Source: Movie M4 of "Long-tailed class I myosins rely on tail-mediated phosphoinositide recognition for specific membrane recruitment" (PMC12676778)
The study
The authors ask how the tails of myosin-1B, -1C and -1D bind phosphoinositide lipids, actin and microtubules, and how this relates to where the myosins sit in living cells during endocytosis and mitosis.

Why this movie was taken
Starved Dictyostelium discoideum AX2 cells were given heat-killed yeast and treated with LY294002 (20 µM), a PI3-kinase inhibitor used to lower membrane PI(3,4,5)P3. Live confocal imaging, one green channel. Five panels, each with different cells, labelled left to right: myosin-1C, myosin-1D, actin (F-actin marker), CRAC-PH (reporter of PI(3,4)P2/PI(3,4,5)P3) and TAPP2-PH (reporter of PI(3,4)P2). White arrowheads mark uptake events. The printed clock (min:sec) runs from 00:00 to 00:22 over 45 frames, about 0.5 s per frame. Scale bar 5 µm. Unsure: the caption does not list TAPP2-PH; the five-panel layout also fits the companion movie of fluid uptake (macropinocytosis) with the same inhibitor. No untreated cells are shown.

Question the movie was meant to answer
Where is each marker during uptake when PI3-kinase is inhibited?

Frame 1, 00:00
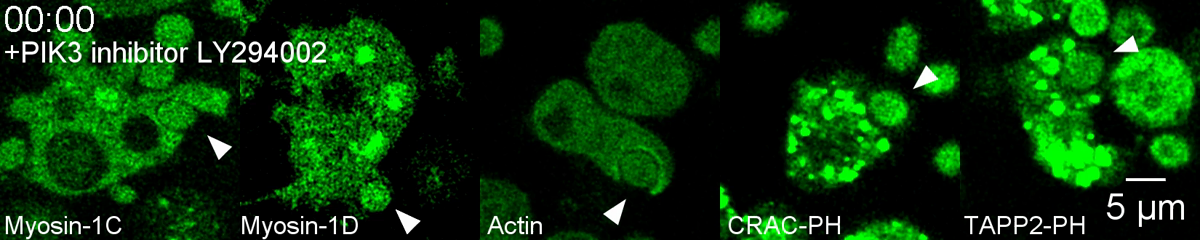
These are Dictyostelium amoebae, professional phagocytes, engulfing heat-killed yeast. Normally, binding a particle triggers Arp2/3-driven actin assembly, which pushes a membrane cup around it. Class I myosins link the cup membrane to actin, and PI3-kinase products, PI(3,4,5)P3 and PI(3,4)P2, accumulate there. In the study's untreated companion movie (M2), myosin-1C, myosin-1D, F-actin and CRAC-PH each outline yeast in their cups. LY294002 should lower both lipids, so the experiment asks whether cups still form and which markers still reach them.

The actin-marker cell has an open cup: F-actin lines most of the yeast and is densest at one free lip, while about 85 degrees of the yeast's circumference still faces the medium. Actin can therefore still build a cup despite the drug. The myosin-1C cell also holds its yeast in an open pocket, beneath a long lip that arches past it; myosin-1C is mostly diffuse, around large dark vacuoles. In the other three cells yeast sit at the margin without a marker outline. Myosin-1D is grainy with bright internal patches. The CRAC-PH and TAPP2-PH cells contain bright bodies, and free yeast also shine, so brightness there need not mean lipid. Diffuse CRAC-PH signal is much dimmer than the yeast, the reverse of the untreated movie, so a weak lipid rim could be missed. The large mottled body beside the TAPP2-PH cell is about twice a yeast's width, probably another amoeba.

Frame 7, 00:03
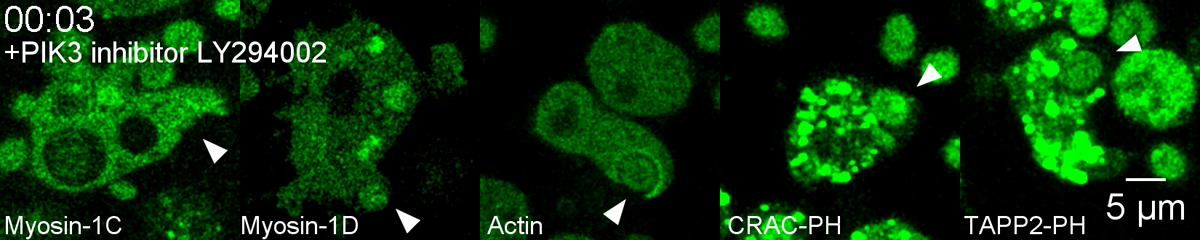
The CRAC-PH cell makes the clearest progress, spreading thin cytoplasm around its yeast. At the start the yeast bulged from the margin with a notch beside it; within about two seconds cytoplasm has closed in along its flanks, and the cell outline now runs almost continuously around it. No CRAC-PH rim appears at the contact, as expected if LY294002 is working, but the reporter is so dim in this cell that its absence is weak evidence. One optical section cannot show whether the cup has sealed.

In the actin-marker cell, the F-actin-lined cup stays open by about 85 degrees, with a dense free lip and no net advance yet. The myosin-1C cell likewise keeps its long lip arched beside an exposed yeast, with myosin-1C still mostly diffuse. The TAPP2-PH cell keeps its yeast in a pocket without clear enrichment around it.

Myosin-1D dims across the whole cell within one frame, too uniformly for relocation and probably an imaging change. One internal patch that remains is round and yeast-sized, perhaps an earlier meal.

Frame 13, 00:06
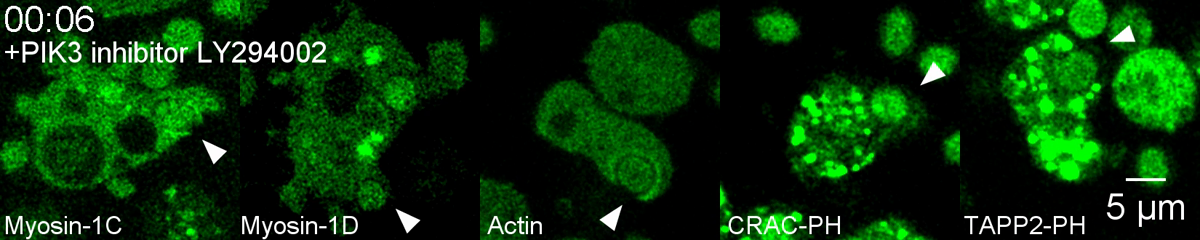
The actin-marker cell begins to close its cup. The dense F-actin lip creeps along the yeast's exposed face, narrowing the opening from about 85 to about 70 degrees in three seconds, while F-actin stays bright at the lip and along the cup wall. The strong signal at the advancing edge is what continued actin assembly pushing the lip forward would produce, although the movie cannot separate new assembly from sliding of existing filaments.

The CRAC-PH cell pushes a broad, thin fringe of cytoplasm past its yeast's outer flank, reaching furthest at about 00:05, but a notch persists on the other side, so complete enclosure is not shown. Still no CRAC-PH rim forms. The TAPP2-PH cell keeps its yeast in the pocket without a marked rim, while its bright internal bodies shuffle and some probably cross the focal plane.

The myosin-1C cell starts to lay its lip and cytoplasm over the yeast's exposed face, with no distinct myosin-1C band yet. Myosin-1D is not enriched at its yeast contact; its brightening internal patches lie away from the arrowed yeast.

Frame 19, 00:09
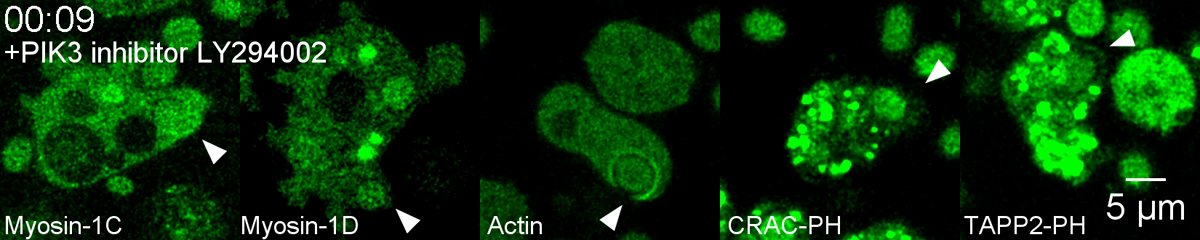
The myosin-1C cell folds its long lip over the yeast. The lobe changes from a ragged point to a broad, smooth, rounded end as cytoplasm fills over the face that was open to the medium. Myosin-1C brightens along this newly covered face through the interval, so the motor appears to come with the advancing lip; cytoplasm piling up there could contribute.

The actin-marker cell keeps closing its cup, with F-actin densest at the moving lip. The opening has shrunk to a little under 60 degrees of the yeast's circumference.

The CRAC-PH cell's outline smooths around its yeast, still without a lipid-reporter rim. The TAPP2-PH cell now shows a thin, faint layer of cytoplasm outside its yeast, separated by a dark gap; it is dimmer than the cell body, so it probably marks the cup wall rather than PI(3,4)P2. Two bright bodies near this cell's margin come together within about a second and then stay together, suggesting docking or fusion, although overlap is possible. Myosin-1D shows no clear change at its yeast.

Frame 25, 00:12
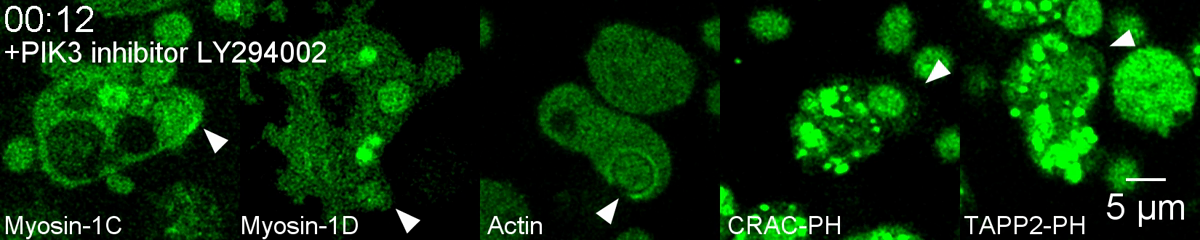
The myosin-1C cell gathers its motor where the lip has just covered the yeast. From about 00:10 a thin bright cap lines the outer edge of the lobe, about twice as bright as the cytoplasm, and it stays through 00:12, longer than frame-to-frame flicker. Myosin-1C is probably holding membrane to cortical actin at the closing cup. If PI(3,4,5)P3 is really low here, other acidic lipids such as PI(4,5)P2, or actin binding by the tail, could hold it; in the related Dictyostelium myosin-1B, both the tail's acidic-lipid site and its actin-binding region are needed to reach actin waves (PMC3991602). Residual PI(3,4,5)P3 remains possible, and cytoplasm squeezed past the particle could add to the effect.

The actin-marker cell's F-actin-rich lip advances further, leaving about 45 degrees of its yeast exposed, half the starting gap. The CRAC-PH and TAPP2-PH cells hold their yeast behind thin, faint cytoplasm without a lipid-reporter rim. Bright bodies near the TAPP2-PH cell's margin cluster but often look two-lobed, more like docking or overlap than completed fusion. Myosin-1D remains diffuse at its yeast.

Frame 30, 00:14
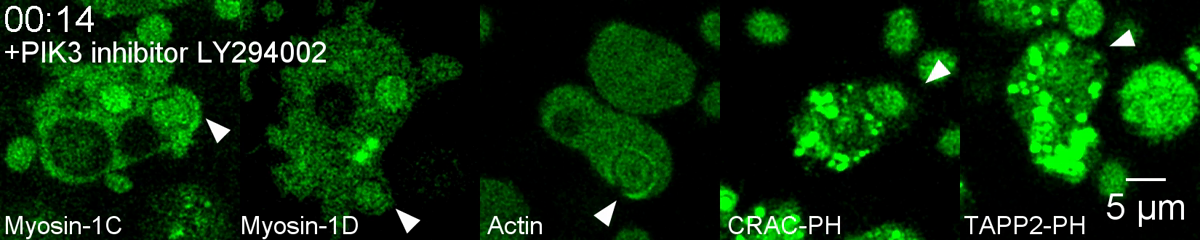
The myosin-1C cell loosens the cap over its yeast: after about 00:13 the dense band thins into a weaker, patchier arc along the outer side, and the round yeast stands out more clearly. Myosin-1C is probably exchanging between cortex and cytosol, or spreading around the particle as the lip finishes covering it. A small focus shift could also weaken the cap. Recruitment at this level thus lasts only about three to four seconds.

The actin-marker cell nearly closes its cup. The F-actin lip has travelled around the yeast until only about 30 degrees remain open, and the lip is still the brightest part.

The myosin-1D cell starts to cover the outer face of its arrowed yeast: a thin layer of cytoplasm appears where the yeast had faced the medium, without a convincing myosin-1D rim yet. Neither CRAC-PH nor TAPP2-PH forms a rim at its yeast. The paired bodies in the TAPP2-PH cell separate and then touch again, so the earlier pairing was not completed fusion.

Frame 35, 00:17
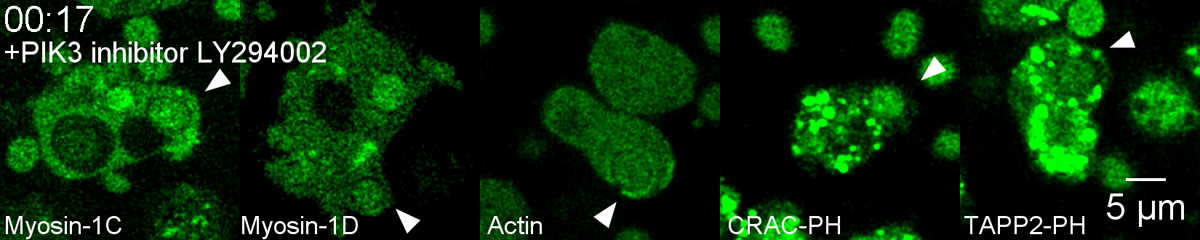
The myosin-1C cell now appears to have its yeast well inside the lobe. A narrow dark gap separates the yeast from a thin outer layer of cytoplasm and cortex, as expected if the cup has wrapped most of the particle. The cap does not reform; instead myosin-1C begins to gather in a dense patch at one side of the lobe, beside the yeast, from about 00:15.

The actin-marker cell leaves only a narrow slit, a little over 20 degrees, between its F-actin lip and the opposite side of the cup. The lining around the yeast blurs at 00:17, in a single frame, while the lip stays bright. A separate F-actin band appears from 00:16 along the cell's outer cortex, away from the cup lining, so this cell assembles actin at two places.

The myosin-1D cell continues to cover its yeast, and a weak, patchy arc of myosin-1D appears along the newly covered face, somewhat brighter than nearby cytoplasm. It may be modest recruitment to the cup, though thin cytoplasm beside a shining yeast could look similar. The layer outside the TAPP2-PH cell's yeast is no brighter than its cytoplasm, and CRAC-PH forms no rim. The large neighbouring body shrinks and dims within about a second, probably leaving the focal plane.

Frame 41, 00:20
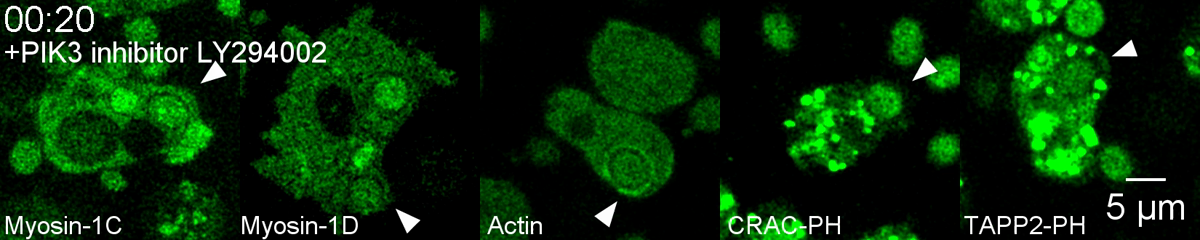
The actin-marker cell closes its cup in this optical section. The F-actin lip meets the opposite wall by about 00:20, so actin now runs around the whole yeast, with the junction still the weakest point. The cup lining is distinct again one frame after its blur at 00:17, so that blur was not coat loss. The separate band on the outer cortex fades after about 00:18. A fused, sealed phagosome would need other planes or a fluid marker to prove.

In the myosin-1C cell, the gap around the yeast stays clear beneath a thin outer layer. The dense patch beside it strengthens, and from about 00:19 it draws out into a short point, where myosin-1C probably joins a new actin-driven protrusion. Thicker cytoplasm there could also raise the signal. The neighbouring dark vacuole narrows, perhaps squeezed or leaving the section.

The CRAC-PH cell loses ground: the cytoplasmic fringe outside its yeast thins. The myosin-1D cell keeps its yeast covered with a weak, patchy outer arc. CRAC-PH and TAPP2-PH form no rim. Two bodies near the TAPP2-PH cell's margin part again, consistent with transient contact. The large neighbour fades out by 00:19 while nearby yeast stay sharp, so it probably lifted out of focus itself.

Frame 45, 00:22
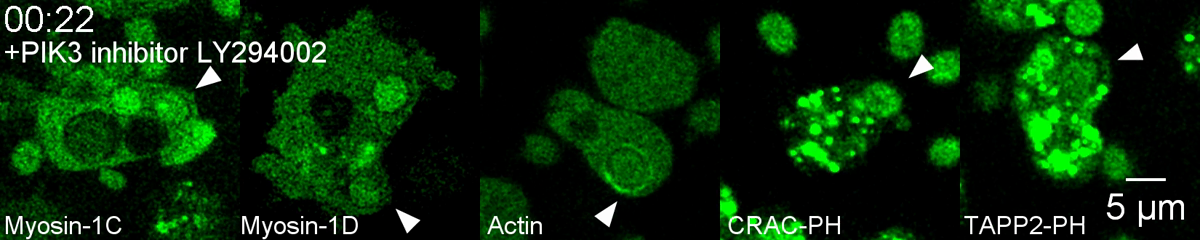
The actin-marker cell ends with a complete F-actin shell around its yeast, now brightest where the lip and the opposite wall met. Actin assembly has thus carried this cup from open to closed, at least in this plane, within 22 s under LY294002. The coat has not come off; in untreated cells it takes tens of seconds after uptake (gone by 37 s in one yeast example, PMC2796722), so this is not evidence of delay.

The myosin-1C cell keeps its dense, pointed patch beside the yeast, more than twice as bright as the cytoplasm, which favours a real protrusion or thickened cortex over flicker. Its neighbouring dark vacuole rounds up again, so the earlier narrowing was reversible.

The CRAC-PH cell ends with its yeast almost bare at the margin: the cytoplasm outside it is nearly gone, leaving a small bright tag at one side. The cup probably retracted without finishing; the cell shifting through the focal plane could look similar.

In the TAPP2-PH cell, the large bright body near the rear margin becomes irregular, shows a dark spot and then looks like several smaller bodies, probably a cluster loosening or rotating. CRAC-PH and TAPP2-PH still form no rim. That fits low PI3-kinase products but cannot prove inhibition, because the CRAC-PH reporter is faint here.

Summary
Dictyostelium engulfs a particle by pushing an actin-supported membrane cup around it. Class I myosins link that membrane to actin, and PI3-kinase lipids normally mark the cup. Here, five cells handled yeast under LY294002 for 22 s.

The actin-marker cell closed its cup in the imaged plane. The uncovered part of its yeast was about 85 degrees until 00:03, about 45 at 00:12, about 30 at 00:14 and zero by 00:20, with F-actin densest at the advancing lip. The myosin-1C cell folded a long lip over its exposed yeast between about 00:05 and 00:10. Myosin-1C formed a cap there from about 00:10 to 00:13, then gathered in a patch beside the yeast from about 00:15 that became a dense point by 00:19.

The CRAC-PH cell spread cytoplasm around its yeast by 00:05, but this layer thinned after 00:17 and was almost gone at 00:22, so uptake probably reversed. The TAPP2-PH yeast lay behind a thin layer from about 00:07. The myosin-1D yeast was covered between 00:13 and 00:17. Membrane sealing was never tested.

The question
Partly answered. F-actin lines the cup throughout and concentrates at its lip (00:00, 00:12, 00:20). Myosin-1C is mostly cytosolic, with a brief cap over the closing cup (00:12) and a dense patch beside it (00:22). Myosin-1D shows only a weak, patchy arc on the newly covered face (from about 00:16). CRAC-PH and TAPP2-PH form no visible rim.

In the untreated companion movie (M2), myosin-1C, myosin-1D, actin and CRAC-PH all outline yeast cups, and CRAC-PH makes a bright ring. The missing CRAC-PH ring here fits low PI3-kinase products at cups that can still close. But the diffuse CRAC-PH signal is only about half as bright as free yeast or less, against roughly five times brighter in M2, so little reporter could also explain it. M2 has no TAPP2-PH panel. Each marker is in a different cell, in one optical section.

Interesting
1. Myosin-1C gathers for only three to four seconds as the lip covers the yeast, whereas in M2 it outlines the cup for much longer. PI(4,5)P2 or actin might recruit it briefly without much PI(3,4,5)P3. Confidence is moderate, since squeezed cytoplasm could look similar. Co-image a cytosolic dye, and compare tail mutants defective in lipid or actin binding.

2. An F-actin cup goes from open to closed in about 20 s under the drug, while the CRAC-PH cell's cup seems to retract. Closure in this plane is clear; how often cups succeed is unknown from one cell each. Count completed and abandoned cups with and without drug in z-stacks, using a pH-sensitive yeast label to time sealing.

3. Bright bodies fill the CRAC-PH and TAPP2-PH cells. In the companion drug movie (M3), the arrowed cells with even reporter signal lack them while neighbours have them, so they are more likely autofluorescent food remnants than lipid-marked endosomes. This is probable, not proven. Image unlabelled cells and lipid-binding-dead reporters, and add endosome markers.

